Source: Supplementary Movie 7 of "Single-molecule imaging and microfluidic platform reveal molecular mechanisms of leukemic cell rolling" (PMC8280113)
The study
The authors perfuse human leukemic progenitor cells (KG1a line) through a microfluidic chamber coated with recombinant human E-selectin, and use single-molecule fluorescence imaging to study selectin ligands on the cells, including on tethers and slings, the thin membrane extensions that reach backward and forward of rolling cells.

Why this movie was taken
It is part of the description of tether behaviour during rolling. A live, otherwise untreated KG1a cell is filmed at a shear stress of 2 dyne cm-2 (0.2 Pa). The only label is Alexa-Fluor-555-conjugated antibody (clone KPL-1) against the selectin ligand PSGL-1; there is no separate membrane or actin marker. Single panel, wide-field epi-fluorescence, shown in a blue-to-white colour scale (read here as dim to bright). Exposure was 30 ms per frame; the frame interval of this file is not stated and no clock is printed. Flow direction is not marked. Scale bar 5 µm.

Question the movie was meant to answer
How do the membrane tethers of a cell on E-selectin, seen through their PSGL-1 label, behave over time under flow?

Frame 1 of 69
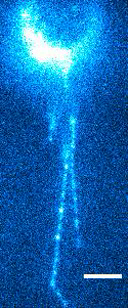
A KG1a leukemic progenitor cell is held on an E-selectin surface by thin membrane tubes. PSGL-1 and other glycosylated ligands bind E-selectin through fast, reversible bonds. In rolling leukocytes, PSGL-1 is known to concentrate on microvilli; when a bond holds while flow drags the cell body on, membrane is pulled from the microvillus into a long tether. Tethers share the load among bonds and slow the cell, and those that detach can swing forward as slings. The movie follows PSGL-1 along such tubes under 0.2 Pa shear, asking whether they hold, slide, retract or break.

At the start, at least two long tethers and two shorter labelled strands extend from the same side of the cell, which is probably upstream, though flow is unmarked. One short strand ends beside the long tethers; the other is closer in, running from the cap to a PSGL-1 punctum, so it may be a short anchored tether. Traced back to the body, the longest exceeds 30 µm, three to four cell diameters, and leaves the field. Its PSGL-1 appears as discrete puncta on a fainter line, so the ligand is sparse or clustered there; whether each punctum is an adhesion cannot be told. Straight segments suggest tension, and the sharp distal bend probably marks an anchor point. PSGL-1 is brightest in a cap on the tether-bearing side of the cell, suggesting a polarised ligand pool. The long tubes fade near the body, probably because they rise out of focus there, so their continuity with the cell is inferred.

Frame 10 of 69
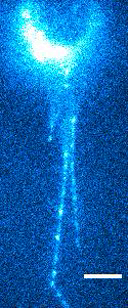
The tethers are holding: over this interval the cell moves no more than about 0.2 µm, and the long tether keeps its course and its distal bend. The second tether and the short stretch also end where they did before. Bond force and membrane tension therefore appear to balance the drag on the cell, with no visible extension, retraction or release. The fixed bend supports the idea of an anchor there.

Within this stable scaffold, PSGL-1 has some freedom. The bright clusters along the outer part of the long tether drift together, 0.3-0.6 µm toward the cell and then back, with no net transport. Because they move in step, the tube membrane itself is probably shifting slightly past its anchors and carrying the clusters, rather than each cluster diffusing or being held on its own. The group that made this movie attributes selectin ligand mobility on tethers to loss of anchorage to actin (PMC9878504), which would allow such sliding. Nearer the cell, the brightest spot now lies about 1.5 µm closer to the body; the earlier spot fades as this one sharpens, so it is probably a different cluster coming into focus.

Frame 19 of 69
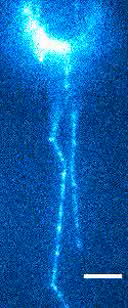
The long tether is being captured by its short neighbour, and its adhesive geometry changes within a few frames. Its cell-side part swings sideways, and the junction between the two tubes moves outward until they meet at the short stretch's tip. That tip stays put, so it probably is an E-selectin-bound anchor. Membrane tubes pulled from one cell are known to zip together, because sharing a stem reduces tube length and energy. That is the likely mechanism here, although overlap without fusion cannot be excluded. The swing pivots about a point beyond the junction, where the long tether was already slightly bent and runs closest to the second tether; that bend now sharpens into a kink. Something must resist the sideways pull there, either a surface attachment or a link to the second tether, which is bent the opposite way at the same level.

During the swing, PSGL-1 clusters on the long tether slide together about 2 µm away from the cell, then stop. All of them lie on the outer side of the moving junction, so membrane flow or recoil as tension redistributes probably carries them. The distal bend and second tether's end hold, while the body creeps nearly 1 µm away from the anchors, consistent with continuing drag.

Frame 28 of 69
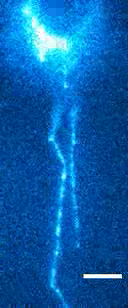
The rearranged tether network holds its new shape while flow keeps drawing the cell away. The long tether keeps its captured course: the kinks at the short stretch's tip and beyond it and the distal bend all hold position, as does the second tether's end. The persistent outer kink shows that something still resists the sideways load there. The second tether keeps its opposite bow at this level, so an unlabelled link between the tubes is possible, as are separate E-selectin attachments; still, they stay nearly 1 µm apart and do not zip together here.

The main PSGL-1 clusters on the long tether's outer part stay close to where their slide ended, so that membrane movement was a brief response to the change in geometry. The cell body meanwhile recedes a further 0.5-1 µm from these fixed points, uncovering a small PSGL-1-bearing point beside the cap. Since the outer clusters do not follow the body, the extra tether length is probably drawn from the cell's own membrane rather than pulled back along the tube. Brightness varies between frames too much to show PSGL-1 gathering at the kinks.

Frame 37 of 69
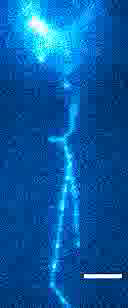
The two long tethers are now zipping together from the cell side outward. Their arms first meet near the body, then the junction runs outward by about 8-9 µm in only a few frames, leaving one shared stem and two diverging outer branches. The anchored tip of the short stretch stays fixed, but its tube has become a sideways spur about 2 µm long that kinks the stem. A mobile, branched junction like this strengthens the case for membrane coalescence over mere overlap, with tension favouring a shorter total tube length.

The distal bend and the second tether's end hold, so probably the same anchors now load the cell through a common stem. The body still gives way, receding by roughly another 1 µm; the tethers brake the cell rather than stop it. PSGL-1 clusters on the long tether's outer part again slide about 2 µm away from the cell, starting as the two arms draw together, which links that movement to the merger.

The outer kink has disappeared into the stem, so whatever held it either released or was never a firm attachment.

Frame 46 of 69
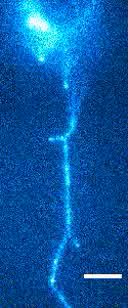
The two long tethers have almost finished zipping into one, and membrane appears to be leaving the junction in both directions. The junction keeps travelling outward, another 7 µm or so at a fairly steady pace, until only about 1.5 µm of the second tether remains as a spur. Ahead of it, the outer PSGL-1 clusters continue their slide away from the cell without a pause, by nearly 2 µm, the brightest reaching the distal bend. Behind it, clusters in the shared stem travel the opposite way, toward the cell, by 2-4 µm. One bright cluster on the long tether shows both: it slides outward until the junction reaches it, then turns back toward the cell. My guess is that merging two tubes into one frees surplus membrane at the junction, which flows off along both the stem and the outer arm, carrying PSGL-1. The tube beyond the field cannot be checked.

The second tether's tip does not move, and the stem bends at the spur's base, so that tip probably still carries load as an E-selectin-bound anchor. The network now has one main stem held sideways by two short spurs and, farther out, by the fixed distal bend. The body recedes only slightly, a few tenths of a micrometre, so load was redistributed without visible loss of adhesion.

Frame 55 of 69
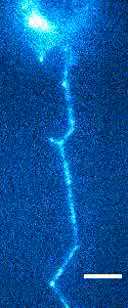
The second tether has now zipped completely into the long one. Its spur vanishes within the first few frames, and the shared tube is drawn about 1 µm sideways until it bends exactly at the spur's old tip. The tip holds this new bend for the rest of the interval, which strengthens the case for an E-selectin-bound anchor. The curved outer arm straightens between this point and the nearly stationary distal bend, so both probably carry tension. As zipping ends, the cellward movement of PSGL-1 in the stem stops and the clusters ease back outward by about 0.5 µm, as expected if the moving junction had driven that flow. The base of the first spur is also pulled slightly outward around its fixed tip as the forces rebalance.

Nearer the body, a further merger follows late in the interval. The stem swings onto the PSGL-1 punctum at the end of the short strand that has reached toward it from the cap since the start, and becomes sharp there, probably because it is drawn down toward the surface. That punctum has stayed nearly still until now while the body receded, so it probably marks another anchored short tether. The cell gives way only a few tenths of a micrometre, and one merged tube now bends around several anchors that probably share the drag.

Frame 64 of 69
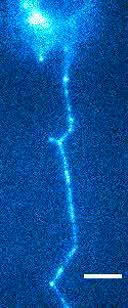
The single merged tether now holds a stable course, apparently close to a new balance between drag, membrane tension and its attachments. The first spur's tip, the bend at the old tip of the second tether and the distal bend all stay put, while the segments between them remain nearly straight. No junction travels and no branch is added or lost. The bend inherited from the second tether persists under sideways load, further supporting an E-selectin-bound anchor there.

Nearer the body, the PSGL-1 punctum moves gradually about 0.6 µm toward the cell, and the stem moves with it and straightens slightly. It had barely moved before the stem joined it, so the simplest reading is an attachment that began to slip or let go once it was loaded by the merged tube; a cluster freed to move along the tube is the alternative. Farther out, the clusters near and at the distal bend show no new 2 µm slide. The large slides thus remain confined to periods of merging, as coupled membrane flow would predict.

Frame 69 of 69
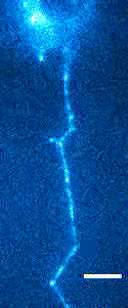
The merged tether stays under load without breaking, letting go or visibly lengthening, and the cell makes no clear further advance. The first spur's tip, the second tether's old tip and the distal bend hold position. The rounded bend on the cell side of the first spur gradually tightens into a corner. Since the spur pulls the stem the opposite way, this corner probably marks another E-selectin attachment, which I had not counted. The bend at the second tether's old tip also sharpens slightly, consistent with tension pulling the tube tight around fixed points.

The PSGL-1 clusters just cellward of the new corner drift only about 0.2-0.4 µm toward the body, a small adjustment rather than another large slide.

Across the movie, separate tethers become one branched, multiply anchored tube while the cell is carried about 3 µm farther from its anchors, mostly before the merging of the long tethers was complete. The lasting bends suggest that coalescence redistributes load among surviving adhesions, though PSGL-1 label alone cannot show which ligand forms each bond.

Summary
A KG1a cell under 0.2 Pa shear is held by long membrane tethers, which share drag among attachments to E-selectin. No clock or frame interval is given, so times are frame numbers.

In frames 1-10 two long tethers and two short labelled strands hold steady. By frame 19 the long tether has joined the tip of one short strand. The network keeps this shape at frame 28. By frame 37 the two long tethers have begun zipping together from the cell side outward. The junction travels on through frame 46, and the second tether is fully absorbed by about frame 51, leaving a bend at its old tip. Around frames 53-56 the merged stem also joins the other short strand near the body. From then to frame 69 one tube runs around several fixed points, with only small adjustments. The body is not fixed: it recedes about 3 µm from the anchors, mostly between frames 10 and 37, then slows.

PSGL-1 clusters on the outer tether slide away from the cell in two episodes: about 2 µm in frames 12-17, and 4-5 µm in one continuous run from about frame 28 to 50. Behind the travelling junction, clusters in the shared stem move toward the cell instead. Tension and the energy saved by sharing membrane probably drive the merging; the lasting bends probably mark adhesions.

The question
The tethers persist under flow but reorganise: they swing, meet, zip into a shared stem and settle into a bent, multiply anchored tube. Frames 1, 19, 37 and 55 show this sequence, and frames 55-69 show the stable result. PSGL-1 lies along the tubes as puncta, which move along them, often together.

The movie answers the question partly. Tether geometry and its changes are clear. True membrane fusion, the identity of the anchoring bonds and the rates are not, because there is no membrane marker, E-selectin is not imaged and the frame interval is unknown. No tether visibly breaks or becomes a sling, and the cell creeps rather than rolls, so those parts of tether behaviour during rolling are untested.

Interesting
PSGL-1 moves away from the travelling junction on both sides: outward ahead of it, cellward behind it, and one cluster reverses as the junction passes. Merging may release surplus membrane that flows off along both tubes. I am fairly sure of the opposite movements and unsure of the cause. Two-colour imaging of PSGL-1 and a lipid dye at a known frame rate would separate membrane flow from cluster movement.

Adhesive tips outlive their separate tethers: the short stretch's tip and the second tether's tip stay fixed after merging, as a spur and a bend. The punctum near the body is an exception: still for most of the movie, it slides about 1 µm toward the cell around and after its merger. Coalescence may therefore let one tube share load across several bonds, not all of which hold. I am fairly sure which points are fixed, less sure that E-selectin holds them. Adding EDTA to break selectin bonds, or imaging contacts by TIRF, would test this.

A small PSGL-1-bearing point beside the cap is distinct by frame 19 and holds position to frame 69 while the body recedes from it. It may be a new short tether; glare could have hidden it earlier, so confidence is moderate. A membrane dye and higher shear would show whether it elongates.

